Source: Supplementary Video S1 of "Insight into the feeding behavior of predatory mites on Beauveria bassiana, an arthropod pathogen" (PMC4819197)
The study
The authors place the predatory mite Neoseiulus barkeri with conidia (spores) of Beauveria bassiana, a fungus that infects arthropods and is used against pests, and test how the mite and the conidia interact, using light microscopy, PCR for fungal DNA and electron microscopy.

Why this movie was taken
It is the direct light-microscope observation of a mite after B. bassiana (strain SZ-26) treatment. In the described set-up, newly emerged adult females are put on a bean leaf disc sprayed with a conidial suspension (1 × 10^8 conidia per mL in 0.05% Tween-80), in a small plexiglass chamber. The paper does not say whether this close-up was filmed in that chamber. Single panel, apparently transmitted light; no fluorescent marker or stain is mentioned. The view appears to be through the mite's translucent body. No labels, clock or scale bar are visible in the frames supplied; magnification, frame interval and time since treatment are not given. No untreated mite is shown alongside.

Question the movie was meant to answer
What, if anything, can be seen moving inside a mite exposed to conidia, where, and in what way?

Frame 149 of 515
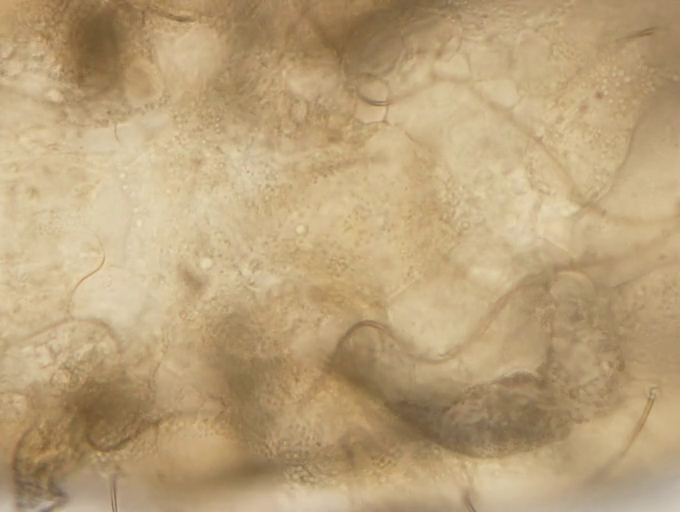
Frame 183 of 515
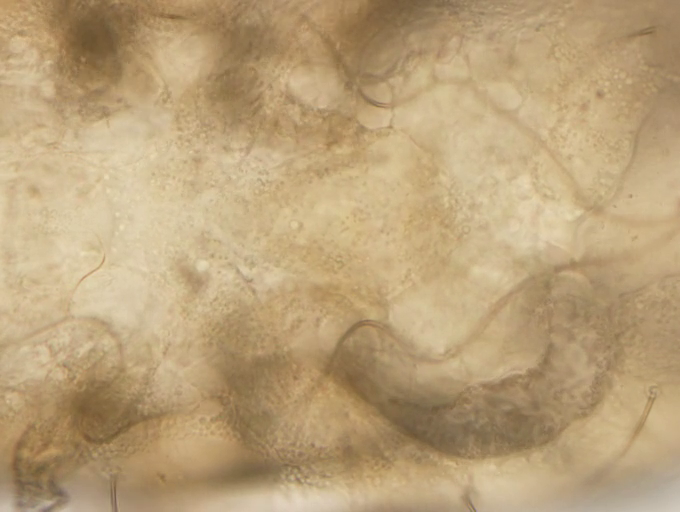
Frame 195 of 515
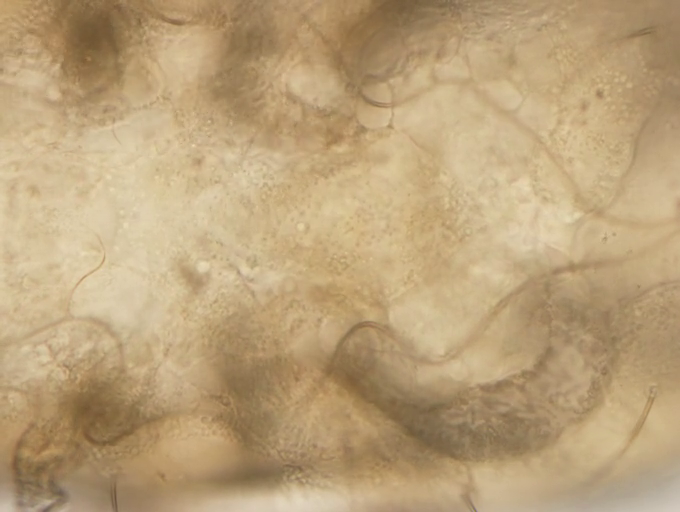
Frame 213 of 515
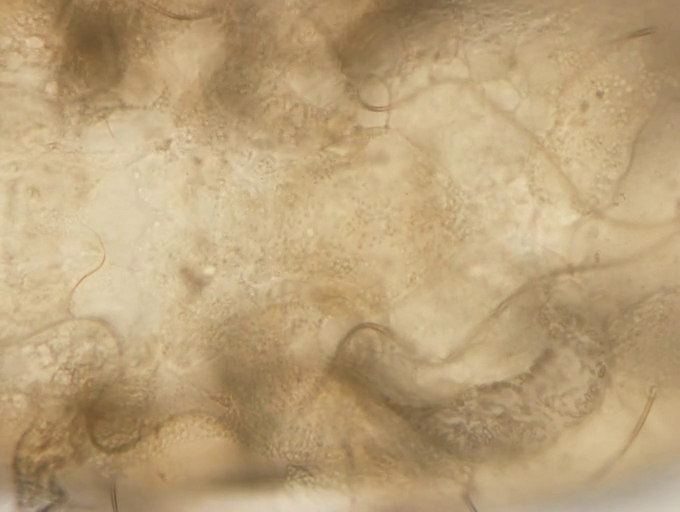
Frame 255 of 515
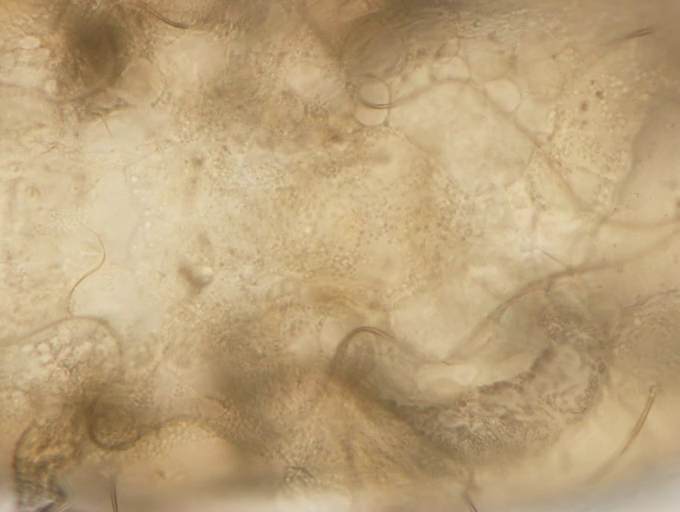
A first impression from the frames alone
Contraction waves run in both directions along the same sac. Seen: a wall bulge travels away from the leg bases at about 118-148. Two later bulges travel toward them, a shallow one at about 343-375 and a deep one at about 433-470, while the ridge and seta beside the sac hold nearly still. Established: gut muscle in mites and ticks can contract and move contents back and forth. Inference: the sac has at least two sites where a wave can start, or a pacemaker that switches. Alternating waves would suit a blind caecum that shuttles contents, including any swallowed conidia, more than a one-way duct. The background does not predict a reversal. Only three waves are seen, so a regular pattern cannot be claimed.

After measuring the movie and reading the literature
Mite gut pouch squeezes in both directions
In one living predatory mite, a pouch along one flank, probably a side branch of the gut, shows one squeezing wave running away from the leg bases and later two running back towards them.

What could not be tested comes first: there is one mite, no untreated animal, no dye, no clock and no second movie. The reversal rests on three waves, only one of them outward.

The movie looks through a living Neoseiulus barkeri exposed to Beauveria conidia. Along one flank lies a granular, crescent-shaped sac. The first reader saw its wall bulge away from the leg bases once and towards them twice, and 3 of 3 of these events are in the pixels.

I straightened the sac and plotted its outer wall over time. One band runs from the leg-base side to the far end at about frames 120-150; two run back at about 345-380 and 435-470. Position and arrival time correlate at +0.98, -0.98 and -0.96. Wall flow and a third timing method give the same signs, though the outward wave weakens to 0.44 in one flow window. The seta moves at most 1 px, while the ridge moves up to 5 px in wave 2. No splice or loop was found. The texture shows that it is the same sac throughout.

The events are not alike. Wave 3 closes into a deep waist that moves towards the leg bases. Wave 1 ends in a nearly standing waist. It also follows three jerks, at about frames 64, 78 and 92, in which the sac snaps back towards the leg bases, all along its length at once. The one outward wave may therefore have been provoked, which weakens the case for a pacemaker that switches by itself.

The best reading is peristalsis of a midgut caecum that can run both ways. That it is a caecum is inferred from related phytoseiids, where dye and spores fill the caeca; a Malpighian tubule is not excluded. Shuttling of contents is not shown: granules keep their order and come back to the same places between frames 40 and 240, as wall-bound inclusions would. The paper's TEM shows large dense bodies in gut-wall cells. No conidium can be identified.

The source paper uses the video only for passage of conidia into the midgut and reports no contraction; both its figures were viewed. The nearest known result is the dissected tick midgut, where a kinin peptide causes waves along the caeca. What is left as new is travel in both directions along one sac in one intact phytoseiid. A dye-fed, untreated mite filmed longer with a clock would settle organ, spontaneity and any effect of fungus.

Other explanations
1. The 1 outward wave was provoked or is partly passive recoil (provoked about 40%; wholly passive about 12%). For: before it, at about frames 64, 78 and 92, the sac snaps back towards the leg bases after slow drifts towards the far end. Against wholly passive: the snaps are simultaneous along the sac (slopes 0 or -0.013 frame/px), while wave 1 arrives in sequence and starts over 20 frames later.
2. Malpighian tubule rather than caecum (about 15%). For: phytoseiid tubules run along the flank from the anal atrium to the first coxae. Against: the sac is broad and coarsely granular. Not excluded.
3. Body-wall muscle or leg movement pressing on the sac (about 8%). For: other organs move throughout. Against: wave 3's waist is local to the sac.
4. Focus change, drift, splice or looped frames (under 3%). Against: still seta, no hard cut, no repeated segment, opposite slopes within one field.
5. Effect of the fungus: cannot be judged without an untreated mite.

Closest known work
Nearest, opened: PMC11091117, dissected tick midgut; a kinin peptide induces 'clear peristaltic waves moving along the caeca' or lateral pulses. Same: travelling waves on acarine caeca. Differs: tick, ex vivo, peptide-induced; the passages read give no direction. Left as new: waves in both directions along one sac in one intact phytoseiid.
PMC5602048 (opened): predatory mite Pergamasus, fixed sections; only suggests midgut peristalsis.
PMC6795443 (opened): dye fills caeca of Neoseiulus californicus; passages read report no motility.
PMC7359143 (opened): spores in caeca and tubule layout in phytoseiids; passages read report no motility.
PMC11903454 (opened): chick embryonic caecum with wave origins at its endpoints; vertebrate.
PMC5856303 (opened): sea spider diverticula; no peristalsis found by word search.
PMC3014745 (opened): acaridid gut pH; no match for movement terms.
Only the open part of PubMed Central was searched; older acarology may hold closer descriptions.

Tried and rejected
Focus, drift, splice and looped frames: rejected.
Wave 1 as a standing change: rejected by ordered arrival, though its late waist at s of about 230-250 is nearly standing.
All three waves running the same way: rejected.
Equal speed both ways: flow gives 8 px/frame for each, other measures 5-10; not claimed.
My first reading that the early pulses drag the sac outwards: corrected; the quick part is a snap back towards the leg bases. Median flow largely misses these snaps, so summed tangential flow from a check is not used as a measure of transport.
Opposite flank as negative control: unclear. Slopes change with the assumed midline, with a run of rho -0.99 at about frames 444-479, overlapping wave 3, and of 0.96 at 213-238; neither a clean negative nor a proven mirror wave.
Regular timing: only three events and no clock.

